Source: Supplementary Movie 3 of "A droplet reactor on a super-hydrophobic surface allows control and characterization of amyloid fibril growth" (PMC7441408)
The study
The authors place protein solutions as water droplets on a super-hydrophobic micro-pillar substrate, control the substrate temperature, and use light-sheet and thermal imaging to study flow inside the evaporating droplet and how it relates to amyloid fibrils. No living cells are filmed.

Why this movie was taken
Earlier movies characterised flow in droplets at different temperature gradients; here the droplet contains pre-formed amyloid fibrils of hen egg white lysozyme (about 5 nm thick by AFM before the experiment). The substrate is heated to 25 K above ambient. Side-view light-sheet fluorescence, greyscale (532 nm laser, 610 ± 20 nm emission, 4× objective); bright signal is taken to be fibril material, but the main text does not say what dye was used. Panel a: real-time movie, labelled 10× play rate, clock in seconds starting at 0.00 s. Panel b: time projection of the imaging; red and blue dashed curves with arrowheads are added by the authors. Scale bars 200 µm. Frame interval is not given; the supplied first and last frames look the same and both read 0.00 s.

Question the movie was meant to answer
How do the lysozyme fibrils behave over time inside the heated droplet?

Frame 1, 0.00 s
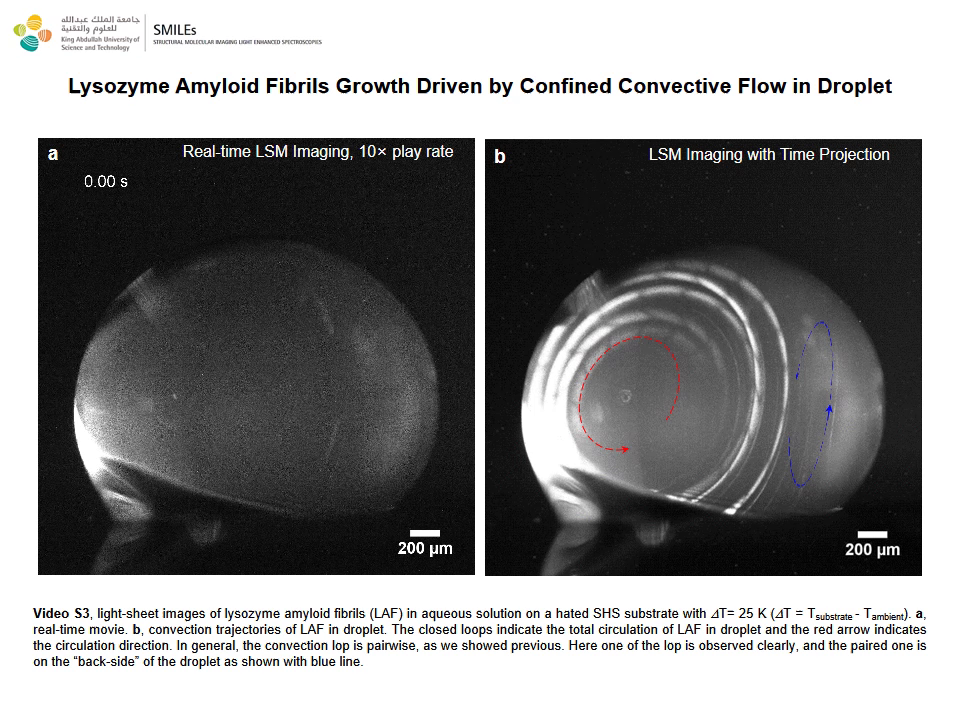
The system is a water droplet, roughly 2.4 mm across, carrying pre-formed amyloid fibrils of hen egg white lysozyme. In amyloid generally, partly unfolded protein stacks into long cross-β filaments, which can lengthen at their ends, break into new seeds, or bundle sideways. Here the substrate is 25 K above ambient, so the base is warmed while evaporation cools the free surface. Buoyancy and surface-tension gradients probably both drive circulation, which could carry fibrils past one another, align them and bring them together, while water loss concentrates the protein. The movie asks what the fibrils do under that transport.

At 0.00 s the fibril material appears mostly dispersed, giving a faint glow through the droplet with only a few small specks and short, faint streaks. Single fibrils, about 5 nm thick, are far below optical resolution, so any discrete speck that is fibril must be a bundle or aggregate. The intense signal at one lower edge may be accumulated material, but light refracted at the curved surface could also produce it. The time projection already shows the later outcome: bright material tracing nested loops, with the authors' arrow running down one flank and back along the base. This single frame shows neither motion nor growth.

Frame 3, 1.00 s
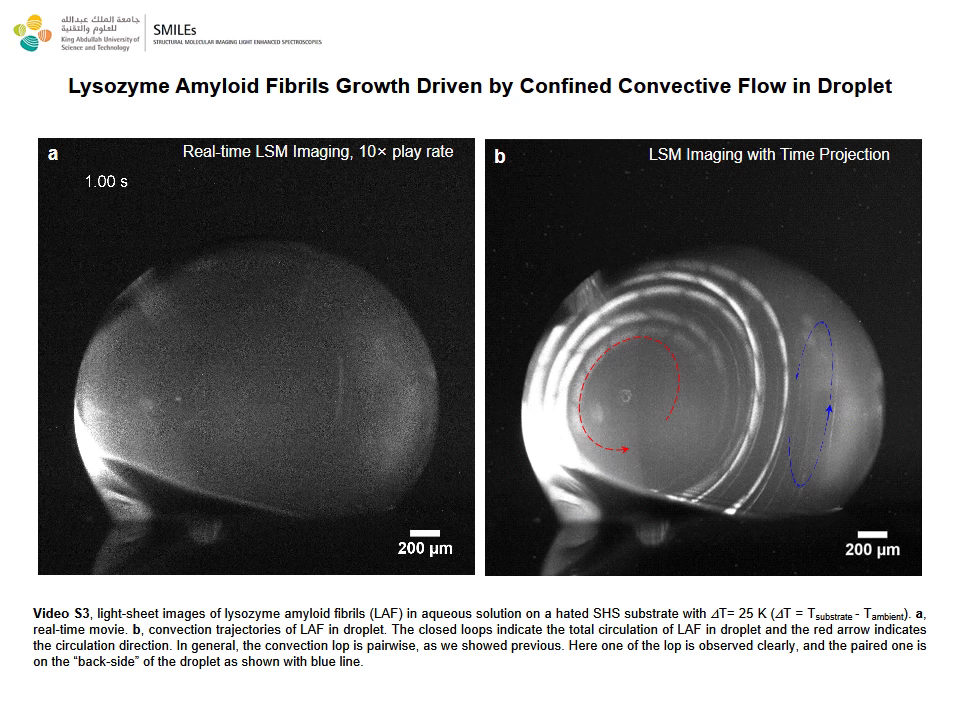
The droplet's circulation is now carrying the fibril material, fast through the outer part of the loop and hardly at all at its core. On the side of the loop away from the bright edge there were two faint streaks, and one second later there is a single one between their former positions. The simplest match, given the authors' arrow, is that the lower streak rose nearly 0.4 mm while the upper one passed on toward the apex or left the light sheet; identity is not certain. By contrast, a speck near the loop's centre shifted only some 35-40 µm, and it sits where the projection shows a tiny ring, as expected for an aggregate held in a vortex core.

At nearly 0.4 mm/s, flow would far outpace diffusion of such aggregates. The streak, about 0.4 mm long, is close to the distance moved, so it may be a small aggregate smeared by exposure as easily as an aligned bundle, and its length is not evidence of fibril growth.

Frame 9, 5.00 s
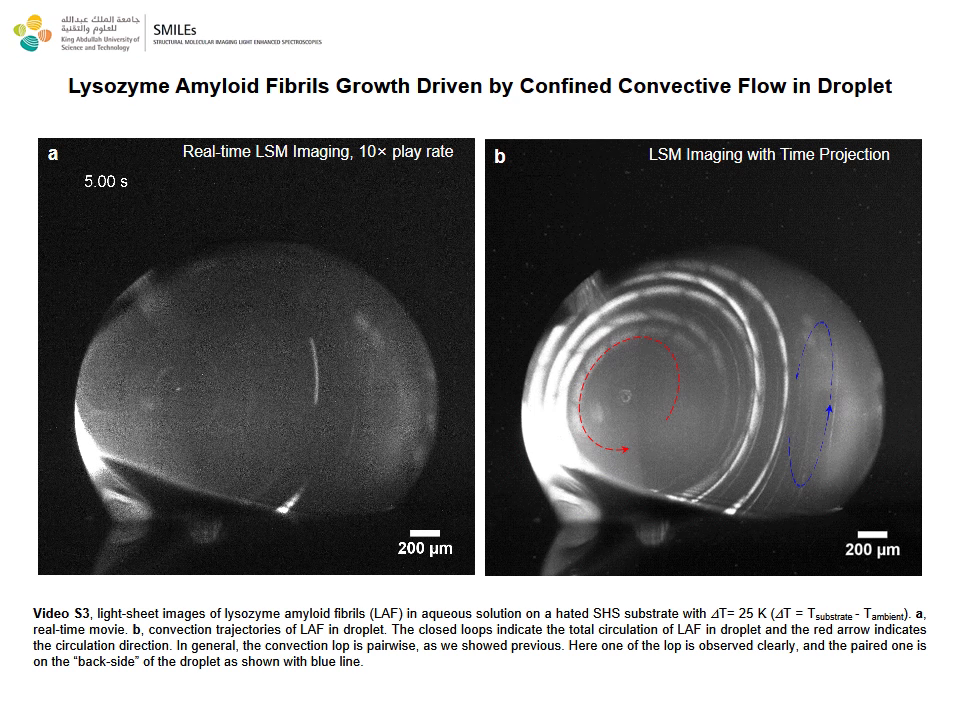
The convective loop is carrying aggregated fibril material up from the heated base toward the apex, and that motion explains the streaks. A faint short trace leaves the base by 3.00 s, a bright curved one continues from its upper end at 4.00 s, and the next begins where that one stopped, at 5.00 s. Each is about 0.43 mm long, which equals the distance moved per second. The bright streaks are therefore best read as a small aggregate smeared over roughly one second of exposure, at about 0.4 mm/s, rather than a long fibril; their length does not measure growth.

The speck at the core drew about half a circle, some 65 µm across, in four seconds, turning the same way as the outer loop. Small radius, not stillness, explains its slow travel. At 5.00 s a second bright trace turns upward at the base, probably another aggregate following a similar path. Any fusion or elongation remains unseen.

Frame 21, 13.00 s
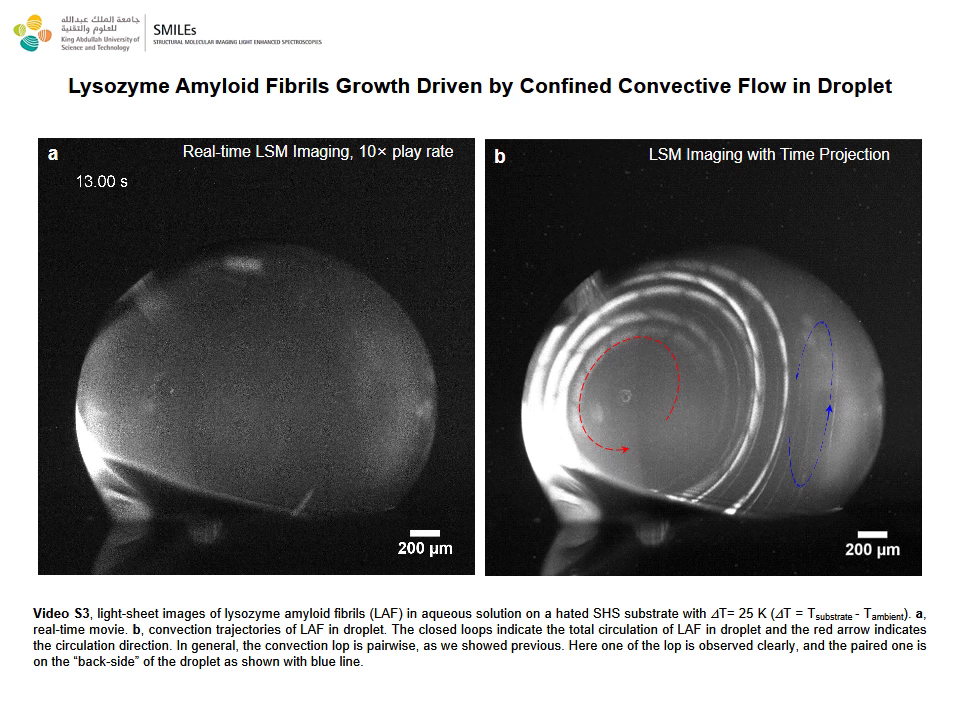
The convective loop keeps cycling aggregated lysozyme fibril material, and the aggregates slow as they near the free surface. The bright aggregate that turned up at the base at 5.00 s rises, leans over and reaches the apex by 13.00 s. Its speed falls from roughly 0.35 to 0.2 mm/s while its streak shrinks from about 0.45 to 0.25 mm, which supports motion blur over a long rigid fibril. The streak also broadens, probably as it leaves focus or is distorted by the curved surface.

A fainter aggregate on a smaller loop still covered nearly 0.4 mm/s, so the fastest flow is not simply outermost, as I implied earlier. Perhaps a lysozyme film slows the interface, though out-of-sheet motion could mislead.

The core speck completed its orbit in about 7 s. At 13.00 s another aggregate turns up at the base, possibly the first bright one returning after some 10 s. No joining or growth is visible.

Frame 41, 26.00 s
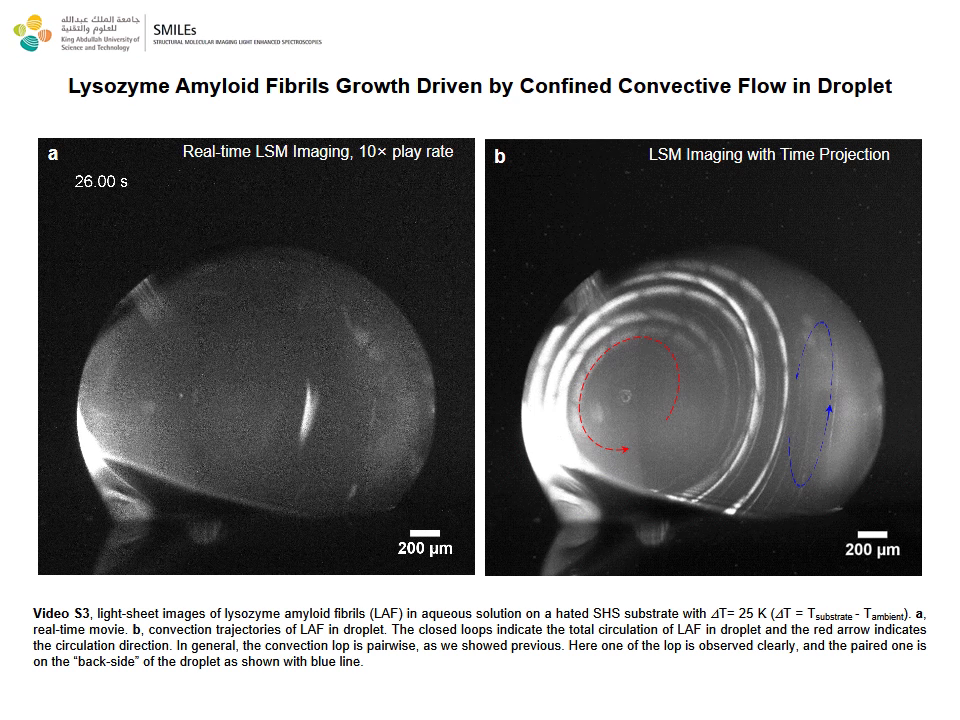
The droplet's convective loop now carries its aggregates through the half not seen before: over the apex, down the free surface and back along the base. The bright aggregate at the apex at 13.00 s is on the descending flank at 17.00 s, having averaged 0.25-0.3 mm/s, and lower still, at the margin of the glare, at 18.00 s. A faint trace rounds the bottom corner at 20.00-21.00 s, a bright spot skims the heated base at 23.00 s, and a bright aggregate is rising by 24.00-26.00 s. That chain makes it probably the same aggregate, with a circuit of 18-19 s. It has come back on a smaller loop, perhaps through drift between flow paths. The aggregate that turned up at 13.00 s climbed outside the first bright one's path, so the 10 s return I suggested is unlikely.

Beyond the main loop, faint streaks appear where the authors place the paired cell. One climbs at only about 0.17 mm/s, but another moves faster and leans toward the apex, so they could belong to a second circulation or to outer paths of the main loop.

The core speck stays trapped. The broader trace at 26.00 s could be a tumbling, irregular aggregate or defocus; neither fusion nor fibril growth is visible.

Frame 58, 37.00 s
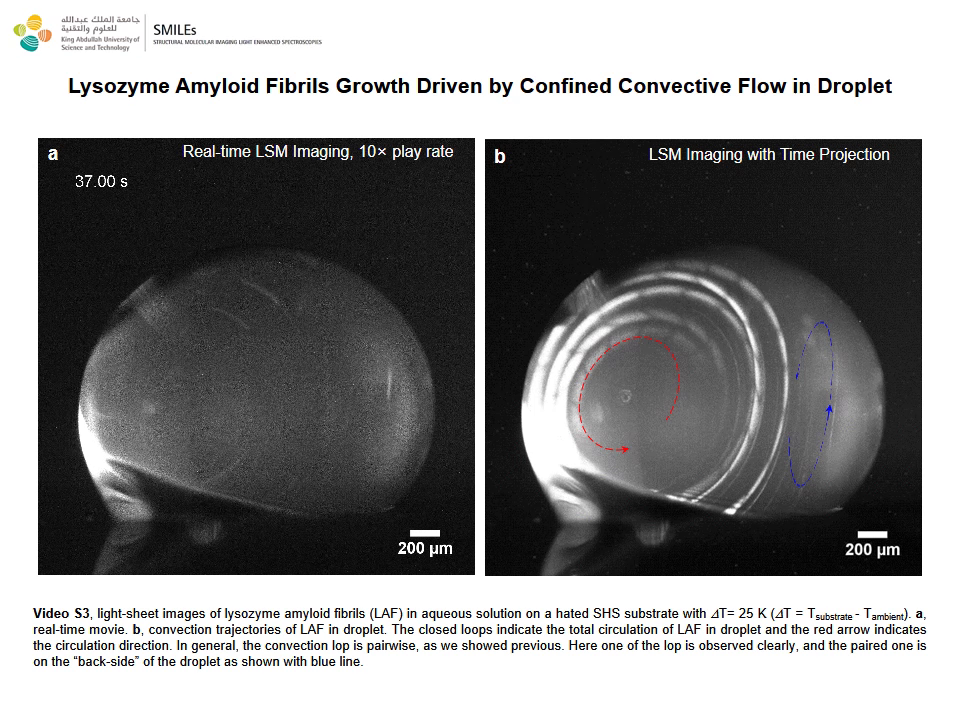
The convective loop carries one large fibril aggregate over the apex while smaller ones follow on nested paths. The bright aggregate that was rising at 26.00 s crosses the apex by 31.00 s at 0.2-0.25 mm/s and has dimmed near the free surface by 33.00 s. Its streak stays near 0.4 mm, longer than the distance it travels per second. The excess, about 0.15 mm, is close to the streak's breadth, and the bright core of the streak is only about 0.26 mm long, so a compact clump blurred by motion and spread light explains it without an elongated fibril bundle.

A thin streak leaving the base at 33.00 s and a companion seen from 34.00 s near the apex by 37.00 s at 0.3-0.35 mm/s. Their lengths match their travel, as expected for small aggregates smeared by exposure.

On the far flank, two aggregates rise in succession at 0.1-0.2 mm/s. The first bends toward the apex by 35.00 s, as an outer path of the main loop would, and no aggregate is seen descending there, so a second circulation is not established. The core speck is no longer distinct after about 28-30 s, so it may have left the sheet. No aggregates visibly join or lengthen.

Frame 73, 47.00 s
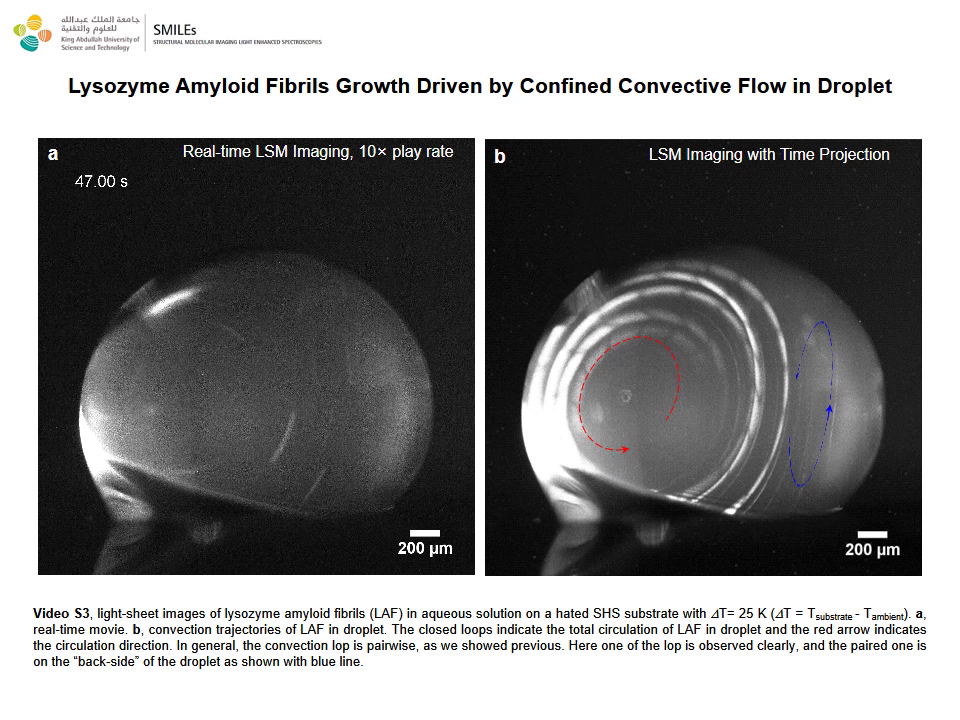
The convective loop brings the bright fibril aggregate round again while a small one shows the whole return limb. The bright aggregate appears on the heated base at 39.00 s, rises, and crosses the apex between 44.00 and 47.00 s. If it is the one that emerged at 23.00-24.00 s, its circuit took 15-16 s, not 18-19 s, as expected on a shorter loop.

It averages about 0.3 mm/s, and its last two streaks lie almost end to end, so blur again accounts for most of their 0.4 mm length. Its fan shape at 40.00 s could be light spread at the base or an irregular clump turning.

Farther inside, a faint aggregate passes over the top of a smaller loop at 41.00-42.00 s, sinks at about 0.3 mm/s until 45.00 s and is swept back along the base by 47.00 s. Unlike the bright one on its earlier circuits, it is never lost in the edge glare, so the descent and return are seen directly.

A thin streak leaving the base at 46.00 s climbs nearly 0.4 mm in the next second. The far-flank aggregate rises at about 0.15 mm/s until it fades after 39.00 s. None visibly fuses or grows.

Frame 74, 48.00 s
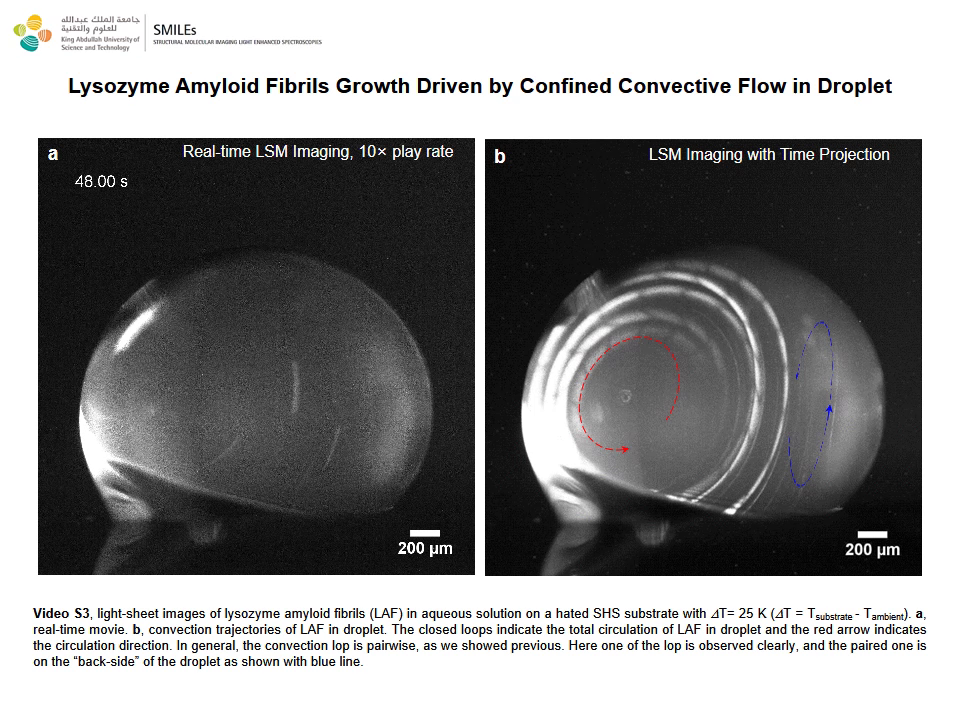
The convective loop is now turning the bright fibril aggregate from the apex down the free surface while smaller aggregates climb the opposite side. The bright one moves about 0.3 mm in this second, but its streak stays near 0.4 mm and overlaps its last position by about 0.1 mm. That leaves a modest excess over blur, from a clump of finite size, spread light or a longer exposure; it does not show lengthening.

The two thin rising streaks each begin almost exactly where they ended at 47.00 s, covering roughly 0.3 mm, as small aggregates smeared by exposure would. A faint trace also curves up from the base on a much smaller loop, probably the aggregate that sank along the flank and skimmed the base a second earlier, so a small aggregate's turn back into ascent is seen as well.

Aggregates thus ride nested paths and stay separate. Velocity differences between paths would shear fibrils and could align them or promote encounters, but none is seen here.

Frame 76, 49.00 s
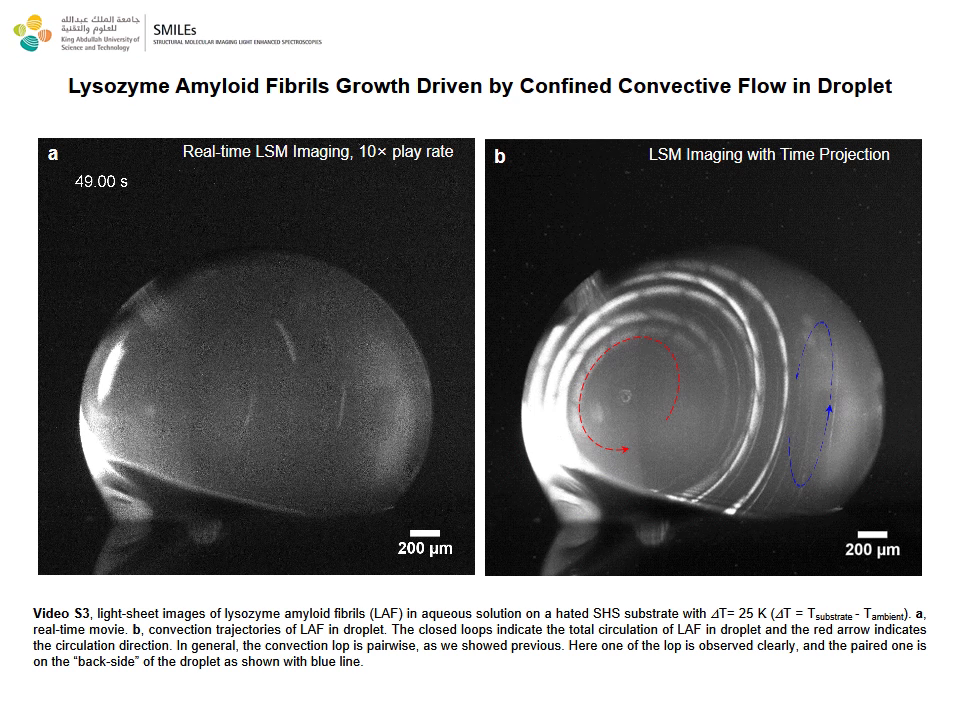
The convective loop now sends the bright fibril aggregate down the flank while smaller aggregates climb the opposite side. The bright one covers about 0.33 mm in this second, slightly faster than its passage over the apex. Aggregates therefore do not always slow near the free surface, which weakens my suggestion of a dragging lysozyme film, though refraction there may distort the distance.

The direction constrains the driver but does not settle it. If the apex were coolest, surface tension would pull liquid upward along this flank, yet the aggregate descends. Sinking of evaporatively cooled liquid in a one-sided buoyant roll would fit. So would surface tension if the coldest point lay low on this side: in simulated uneven droplets on a heated substrate, with surface-tension flow, the coldest point moves to one side and a single vortex forms (PMC9861089). No temperature is recorded here.

The two thin streaks again start where they ended, at roughly 0.3 mm/s. The faint inner one turns upright and moves only about 0.2 mm, though one second is too short to call the deeper flow slow. The bright streak shows no resolved growth, and no aggregates merge.

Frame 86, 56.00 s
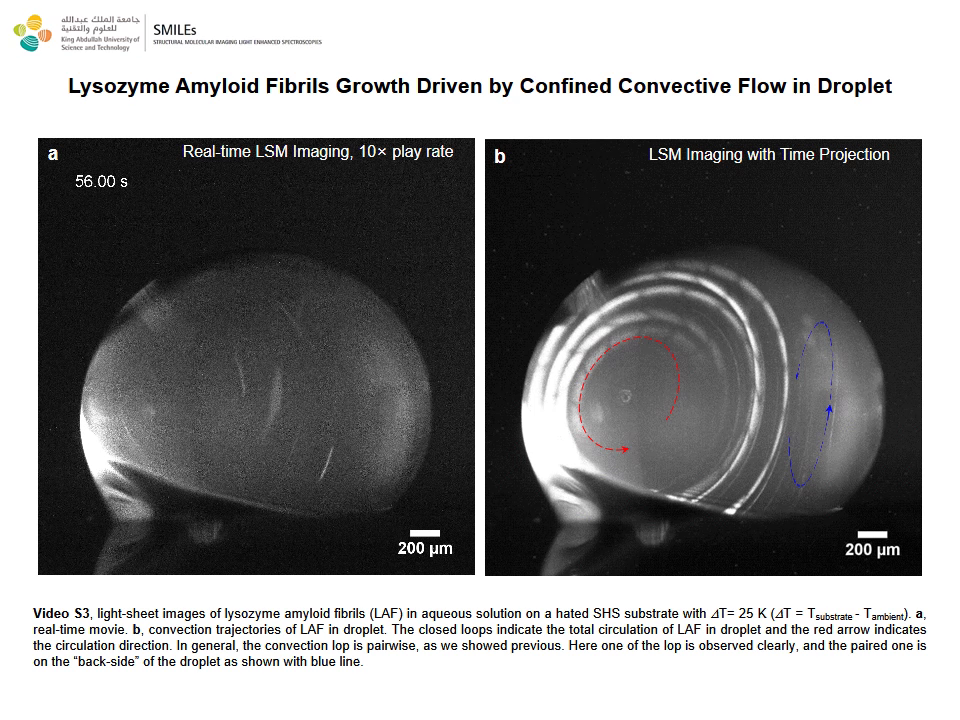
The convective loop takes the bright fibril aggregate down the flank, back along the heated base and into another ascent. The aggregate sinks at about 0.3 mm/s until 51.00 s, rounds the bottom corner at 52.00 s and skims the base at 53.00 s. A 0.4-0.45 mm streak leaves the base by 54.00 s and has become a broader, upright trace by 56.00 s. The unbroken sequence makes it very probably the same aggregate, now with a circuit of about 14 s on a path still further inward. It is much dimmer, so it may lie partly outside the light sheet or in weaker illumination; dimming alone would not show that fibrils broke apart.

The small aggregate on the inner loop passes over its top again at 52.00 s, about 11 s after the last time, so inner circuits are shorter.

A thinner streak inside the bright one rises at about 0.25 mm/s, while an aggregate leaving the base farther out manages only about 0.2 mm/s and draws a correspondingly shorter streak. Speed thus varies across the loop, so fibrils are sheared between paths, but the traces remain separate and no joining or elongation is visible.

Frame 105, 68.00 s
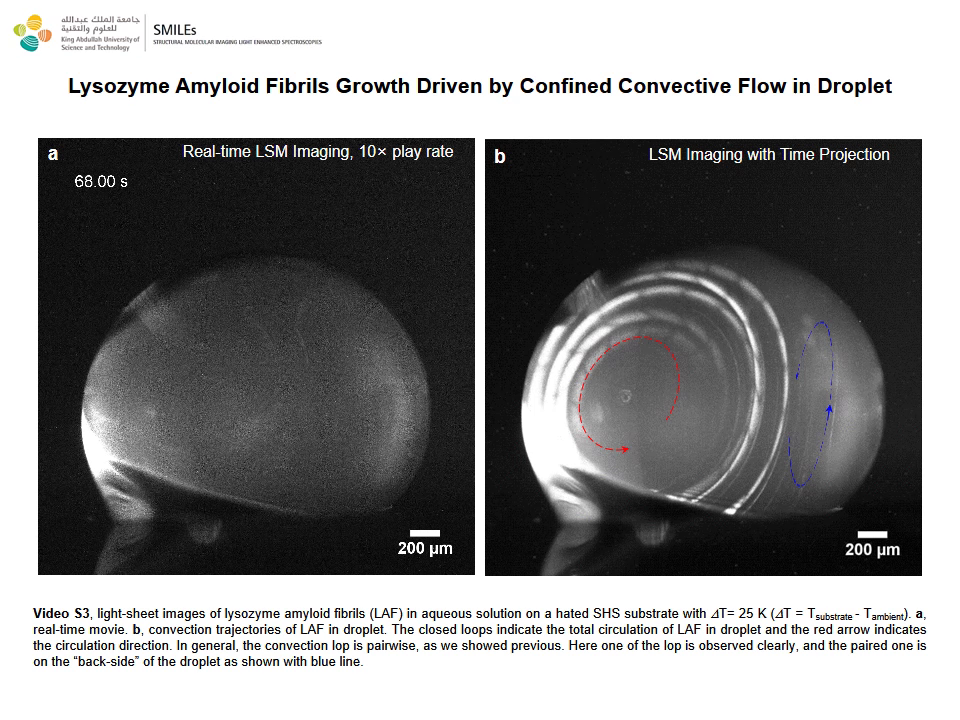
The convective loop carries the bright lysozyme fibril aggregate through one more full circuit, still further inward. The dim, upright aggregate of 56.00 s brightens as it crosses over the top by 60.00 s, sinks along the flank until 64.00 s, rounds the bottom corner at 65.00 s and returns along the base at 66.00-67.00 s. Its earlier dimness was therefore reversible and fits uneven illumination or position in the sheet, not broken fibrils.

It averages about 0.25 mm/s, yet its streak stays near 0.4-0.5 mm. The excess is about the same as the streak's breadth, so a clump of finite size and spread light suffice; the length does not show elongation.

One aggregate climbs the far flank at about 0.2 mm/s, then leans toward the apex by 64.00 s. It could be riding an outer path of the main loop, as the earlier one at 35.00 s could, which again leaves a second circulation there unproven.

At 68.00 s only faint streaks and a diffuse patch low in the interior remain. The patch continues the bright aggregate's path, so it is probably that aggregate out of focus or partly outside the sheet, with a faint small aggregate trailing on the inner loop. Dissolution is not shown, nor is fusion or growth.

